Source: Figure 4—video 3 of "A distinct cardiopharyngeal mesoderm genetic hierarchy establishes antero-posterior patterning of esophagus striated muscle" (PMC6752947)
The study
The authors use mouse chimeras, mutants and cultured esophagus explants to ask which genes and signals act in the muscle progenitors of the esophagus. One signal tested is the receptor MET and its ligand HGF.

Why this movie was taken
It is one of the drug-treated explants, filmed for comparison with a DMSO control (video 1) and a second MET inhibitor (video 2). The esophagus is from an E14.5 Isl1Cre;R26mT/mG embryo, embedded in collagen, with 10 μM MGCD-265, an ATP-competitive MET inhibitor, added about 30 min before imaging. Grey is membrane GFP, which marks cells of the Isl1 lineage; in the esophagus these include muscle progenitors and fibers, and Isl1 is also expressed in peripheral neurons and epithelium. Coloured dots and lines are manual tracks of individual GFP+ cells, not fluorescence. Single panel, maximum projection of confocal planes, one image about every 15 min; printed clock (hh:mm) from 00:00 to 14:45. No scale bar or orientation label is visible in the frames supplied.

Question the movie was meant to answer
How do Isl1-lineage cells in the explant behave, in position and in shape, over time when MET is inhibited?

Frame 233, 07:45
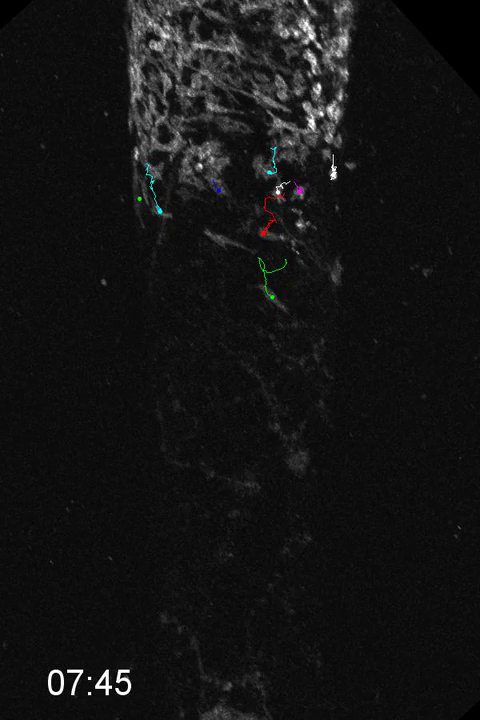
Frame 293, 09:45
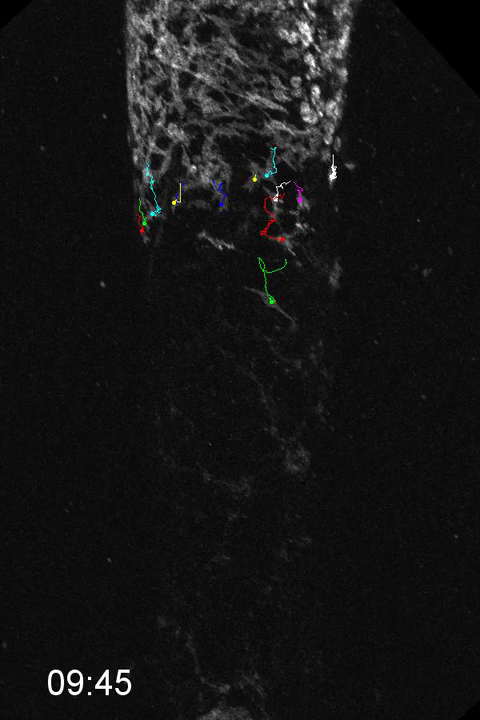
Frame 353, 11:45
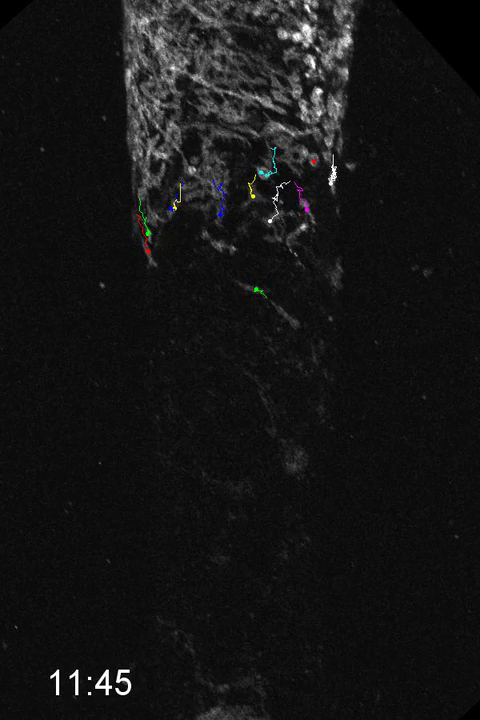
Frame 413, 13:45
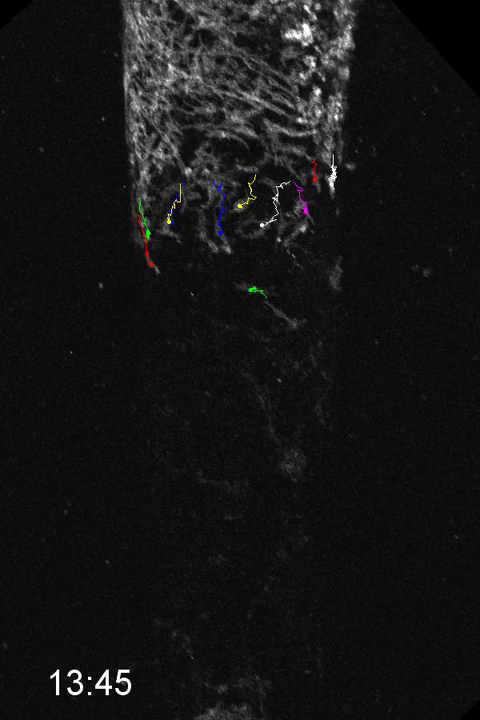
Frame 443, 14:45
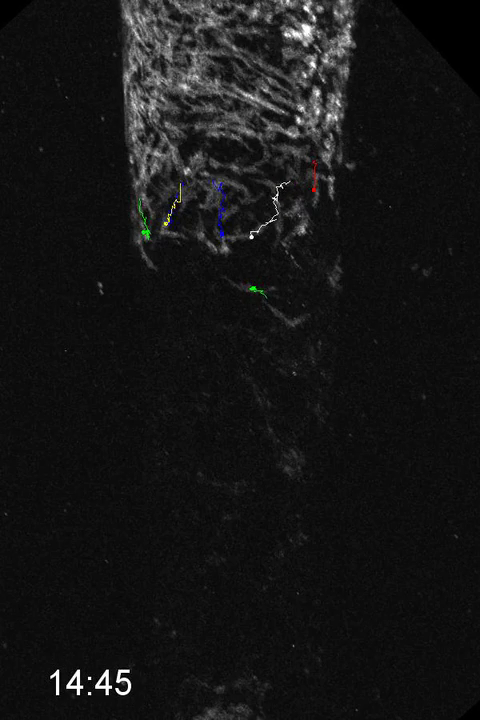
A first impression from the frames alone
A bipolar scout seems to divide without withdrawing its processes; the daughters end in line, each with one process, and then stall. Seen: the cell has long processes at both poles by 09:45, its body rounds at 10:00 with thin processes still present, and by 10:30-10:45 two slender profiles lie in line along the mother's axis. To 14:45 the rostral profile points back toward the front, while the caudal one keeps the long process and bends its tip sideways; neither gains much ground. Known: mitotic cells usually round up, but some elongated or migratory cells keep processes through division. Inference: inherited processes could preset opposite daughter polarities, so a division ahead of the front would hold position rather than advance the lineage. The division is probable, not proven, because no chromosomes are labelled and a second overlapping cell cannot be excluded in projection.

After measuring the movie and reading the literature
One esophagus cell divides while keeping its arms
In one esophagus explant treated with a MET inhibitor, one isolated lead cell, a putative muscle progenitor, rounded its body while thin processes stayed out and became two in-line cells, but it had already stopped advancing about two hours before.

This is one cell in one movie, and the tests that would prove it (a chromatin label, a 3D stack, faster sampling) cannot be run on these files. The causal part of the first reading came out wrong.

The cell is the most caudal Isl1-lineage cell in an explant given the MET inhibitor MGCD-265, alone on dark tissue. By 08:45-09:45 it is a spindle with a process at each pole. At 10:00 the body becomes a bright ball for one image, with thin lines still running out. By 10:30-10:45 two slender profiles lie end to end on the old axis, with a dim gap between them.

The thin lines carry the claim. At 10:00 the caudal line reads 37.6 against a maximum of 29.8 for 300 displaced lines, and it reads background before the process exists. A second test, with rays around the body, also detects it, and detects nothing around three other isolated round cells. The rostral line is weaker: it just beats the maximum in the first test (33.3 against 32.0) and fails it in the second. So persistence is solid for one process and probable for the other.

Two parts of the first reading fail. The daughters do not stay one-armed after about 12:00. And the stall came first: the body had been fixed since about 07:45 and the caudal tip since about 09:00. Low mobility under both inhibitors is already in Fig. 4I-L.

In the control, 0 of 2 isolated round cells that probably divide shows a process. In the other inhibitor movie the lead cell seems to divide without full rounding, but is too dim to score. One event against two says nothing about the drug. The one control mother I could measure was also shorter (32-44 px against about 70), so length is confounded with treatment, and round cells without processes occur in this movie too.

Figure 4D marks this cell as a front progenitor; the passages searched do not mention its division. Elongated endothelial and neural crest leaders keep their shape through mitosis, and a collagen study cites fibroblasts that round while keeping anchored protrusions. What is left as new is the setting: a single, well-seen case in a putative esophagus muscle progenitor. A histone reporter at 1-2 min, comparing cells matched for length with and without inhibitor, would test it.

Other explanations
1. A second overlapping cell slides apart. For: projection, no nuclei. Against: isolated for hours, no cell arrives, rounding and brightening, both profiles on the mother's axis. About 5%.
2. Full retraction and regrowth along the same paths between images. For: 15 min sampling; both lines dim; the rostral line fails the null maximum in one of two tests. Against: the caudal line passes both tests in the rounded image. About 12% caudal, about 30% rostral.
3. The lines are neurites, membrane trails or compression residue. For: faint neurites nearby. Against: the caudal path is at background at 07:00 and regains brightness at 10:15. An emptied retraction fibre fits the best explanation. About 10%.
4. Contraction or fragmentation without division. Against: both products stay intact and extend processes for over 4 h. About 3%.
5. The inhibitor causes process retention. For: 0 of 2 control cells retained. Against: 1 against 2 is far too few; one control mother measured 32-44 px long against about 70 px here (overlay included; the second could not be measured), so length is confounded with drug; this movie also holds process-free round cells. Not testable.

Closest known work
Nearest opened: PMC7619237 (passages read): elongated leading endothelial tip cells, trunk neural crest leaders and other motile cells keep interphase shape through mitosis, with asymmetric daughters. Same: an elongated leading cell keeps extension(s) and divides on its axis. Different: here the soma rounds, and no leader/follower outcome is shown.
PMC4872764 (passages read): cells in 3D collagen stay elongated and their long axis predicts division axis, but over 95% withdrew protrusions. It cites 3T3 cells in fibrin that round the body while keeping long attached protrusions, the closest match in form; that primary paper was not found or opened.
PMC12917047 (passages read): muscle stem-cell sisters move the same or opposite ways after mitosis; nothing on retained processes in those passages.
PMC3157006 (passages read): division orientation of satellite cells on fibres.
PMC7614879 and PMC7521479: search abstracts only, not opened; retraction fibres and memory of interphase axis.
PMC6752947: source, opened.
Left as new: only the cell type and tissue, one putative mouse esophagus muscle progenitor.

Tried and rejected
Ring-template search for round cells in all three movies: processes cannot be assigned in crowded areas, so no rate is given. Division as cause of the stall: rejected. Lasting one-process daughters: rejected. Drug effect on process retention: 1 inhibitor event against 2 control, not testable. Control mother length: one of two measurable; the mask on the other failed. Daughter size asymmetry: the green overlay hides the rostral cell. Daughters moving on in the control: seen by eye, with lineage through the mitosis probable but not proven.

